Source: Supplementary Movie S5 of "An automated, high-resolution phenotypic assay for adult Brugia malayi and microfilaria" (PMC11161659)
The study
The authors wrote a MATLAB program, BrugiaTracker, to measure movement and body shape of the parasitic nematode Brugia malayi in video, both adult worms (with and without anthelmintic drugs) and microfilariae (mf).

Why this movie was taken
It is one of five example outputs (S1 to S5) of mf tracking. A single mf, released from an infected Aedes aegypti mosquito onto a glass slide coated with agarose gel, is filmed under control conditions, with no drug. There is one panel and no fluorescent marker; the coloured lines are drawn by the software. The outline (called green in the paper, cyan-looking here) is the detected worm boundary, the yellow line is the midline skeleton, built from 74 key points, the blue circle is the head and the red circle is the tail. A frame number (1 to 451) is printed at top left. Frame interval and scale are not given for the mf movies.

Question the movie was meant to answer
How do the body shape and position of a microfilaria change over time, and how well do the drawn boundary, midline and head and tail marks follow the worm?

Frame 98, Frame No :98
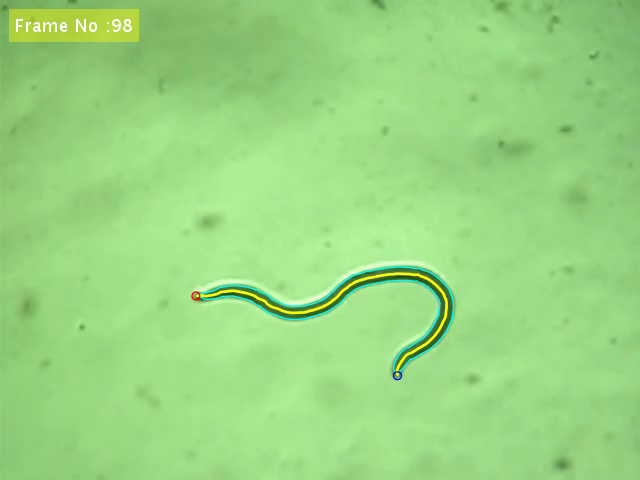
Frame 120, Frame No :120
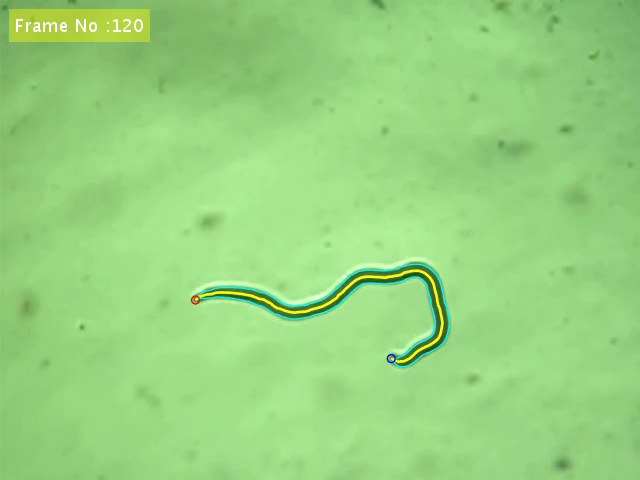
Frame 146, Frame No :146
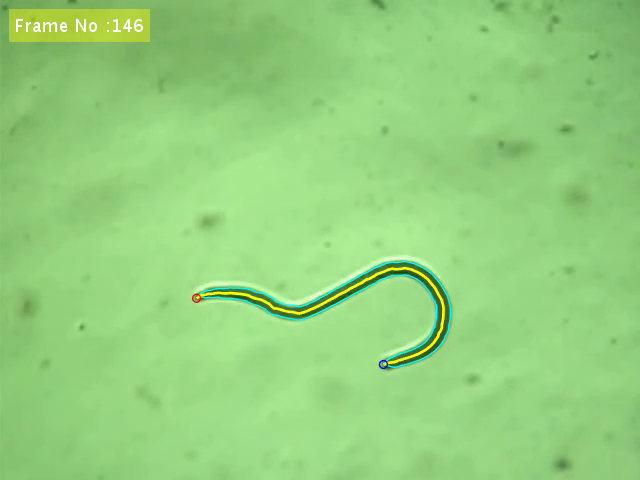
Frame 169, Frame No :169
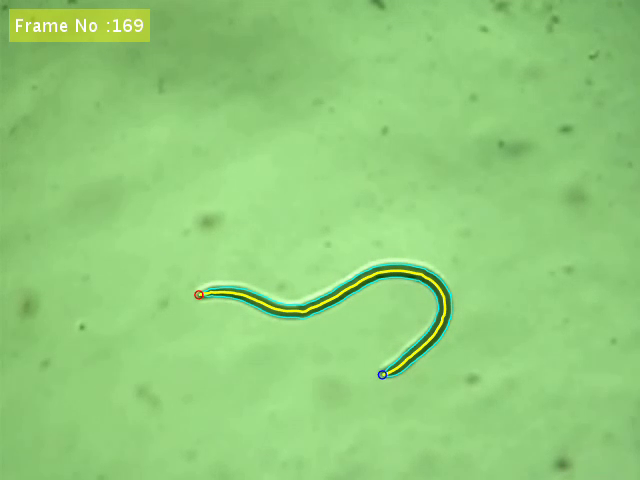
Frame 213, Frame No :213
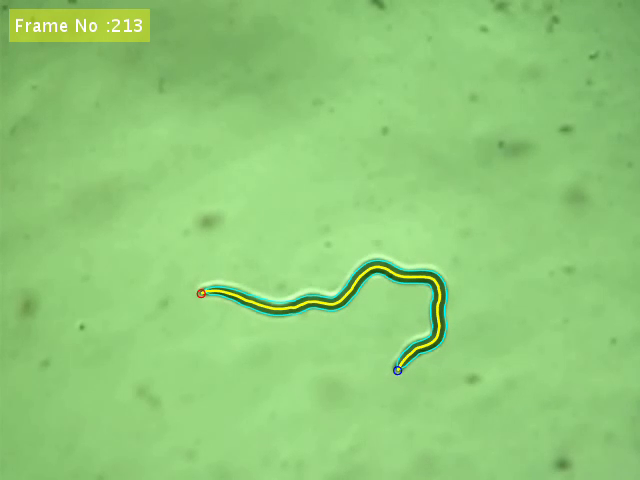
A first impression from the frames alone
Switch from a travelling wave to bends that rock back and forth without net passage. Seen in frames: up to about frame 98 bends run tailward and the oldest leaves at the tail. From about frame 206 to the end, one mid-body crest stays within roughly one body width of the same place on the agarose through several head cycles and both drift directions. It shifts headward, then tailward, and never travels off the tail. The hump behind it rises and sinks at nearly the same place (206-219, 271-322, 373-399). Inference: the wave phase may oscillate instead of advancing, so the larva is active but nearly reciprocal, which would explain the lack of travel better than slippage alone. A persistently contracted muscle region or a groove in the agarose could also hold the crest.

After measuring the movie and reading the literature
Larva's body wave rocks instead of advancing
In one clip of one young filarial worm, bends first run from head to tail, then for about the last 250 of 451 frames the same bends shuttle forwards and backwards over about a fifth of the body, with almost no net wave advance and almost no travel.

First, what is missing: this is one worm, with no frame interval, no muscle or neural readout and no test of whether its tail was stuck. The movement is measured; its cause is not.

A filarial larva crawls by passing bends from head to tail. In this clip it does so only for about the first quarter. A curvature kymograph shows bands running to the tail and leaving there up to about frame 98: 26% of body length, all in one direction. The wave then creeps and falters. From about frame 190 the same bands run headward and tailward in turn, with six reversals. Over frames 206-451 the pattern covers 57% of body length and ends 1% from where it began. A second segmentation, from raw dark pixels alone, gives 58% and 0%, with front and rear in step (r 0.95). The stage is still.

The first reader's main point holds. Three details change. Rocking begins near frame 190-206, not 98. The crest is not held within a body width: it ranges over about 33 px on the agarose and from 36% to 57% of the body, which speaks against a groove or one contracted patch. And in frames 98-200 front and rear are not in step (r 0.12).

Body movement along its axis follows the wave (r 0.92 at 40% of the body), so lack of net phase, more than slip, accounts for lack of travel. In this worm bends deepen while moving headward and flatten while moving tailward (r -0.86; -0.80 from raw pixels). The other four movies do not share one such rule (r from -0.83 to 0.75). After frame 98 the rear barely moves (9 px in x at the tail, 43 px at 30%). A front half working against a straight or stuck rear is my inference.

All four other mf movies show some reversals (0.11-0.48 against 1.33 per 100 frames). None cancels over 354 frames (lowest ratio 0.24 against 0.02), but one, S2, cancels over 246 frames. S5 may be the far end of ordinary behaviour.

The paper plots alternating forward and reverse head movement. Its Fig. 7A appears to be this worm, 60% forward and 40% reverse, nearly stationary. It does not extract wave phase and says bends generally run from head to tail. Path retracing on reversal is known in C. elegans. I rate this a real, modest new case of a known kind. Head and tail marks are probably swapped in S2 and S4.

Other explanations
1. Rear end stuck to the agarose as cause or part cause (about 40%; can hold together with the best explanation). For: tail x range 9 px against 43 px at 30% of the body in f206-451; graded axial motion; turn-around when straightest (f190, f257). Against: in 4 of 4 other worms the leading end also moves more than the trailing end though they travel; S1 f471-716 has rear slopes of 0.19 and 0.15 (with gaps); no adhesion or sheath visible. Untested.
2. Groove in the agarose holds the crest (about 7%). Against: the crest moves about 33 px in x and 28 px in y.
3. Fixed contracted muscle region (about 3%). Against: the crest passes along 36-57% of the body.
4. Slippage under an advancing wave as main reason for no travel (about 3%). Against: net phase is about zero. Slip is present, largest at the rear.
5. Tracking artefact (about 1%). Against: raw-pixel segmentation agrees, background still.
6. Head and tail swapped in S5 (about 4%). Against: the red end is thinner (8.5 against 11.5 px), as a tail should be. Fig. 7A colours it the other way. A swap would flip directions, not the cancellation.

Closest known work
Nearest: PMC11161659 (source, opened). Same: alternating forward and reverse head movement, almost stationary worm. Left as new: that the whole-body wave retraces itself with net about zero, the switch from travelling to rocking within the clip, and the link between bend depth and phase in this worm.
PMC3391229 (opened, passages): C. elegans on agar; curvature wave propagates backward from the head with abrupt jumps in amplitude, wavevector and phase; after reversal the worm often retraces part of its track. Same: path retracing. Differs: no sustained zero-net rocking, not a filarial worm.
PMC7302863 (opened, passages): Brugia larval migration and L3 chemotaxis; no body-wave kinematics in the passages read.
PMC5780044 and PMC5780042 (not opened; search abstracts): separate oscillators for forward and backward movement, and several rhythm generators, in C. elegans.
Eight searches of titles and abstracts gave no paper on microfilarial wave phase; that is a limited search.

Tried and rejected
- First yellow threshold failed on S2-S4 (15-20% of frames usable); a background-relative one worked.
- Groove or fixed contracted muscle: rejected, the crest moves in both frames of reference.
- Rear immobility as unique to S5: not clean (S1 f471-716).
- Depth-phase locking as a general rule: rejected. S1-S4 whole-movie r = -0.21, 0.75, 0.19, -0.83.
- Lack of net phase as unique to S5: holds over 354 frames, fails over 246 (S2).
- Raw-pixel crest position: invalid. It picked up dark background at the top image edge (y = 0) and is not used; crest positions rest on the drawn midline.
- S2 and S4 seemed to crawl backward (net headward waves), but their marked head is the thinner end (10 against 12 px; 8 against 9.5) and Fig. 7 appears to colour them the other way. Their marks are probably swapped. Net/gross ratios and reversal counts do not depend on this.

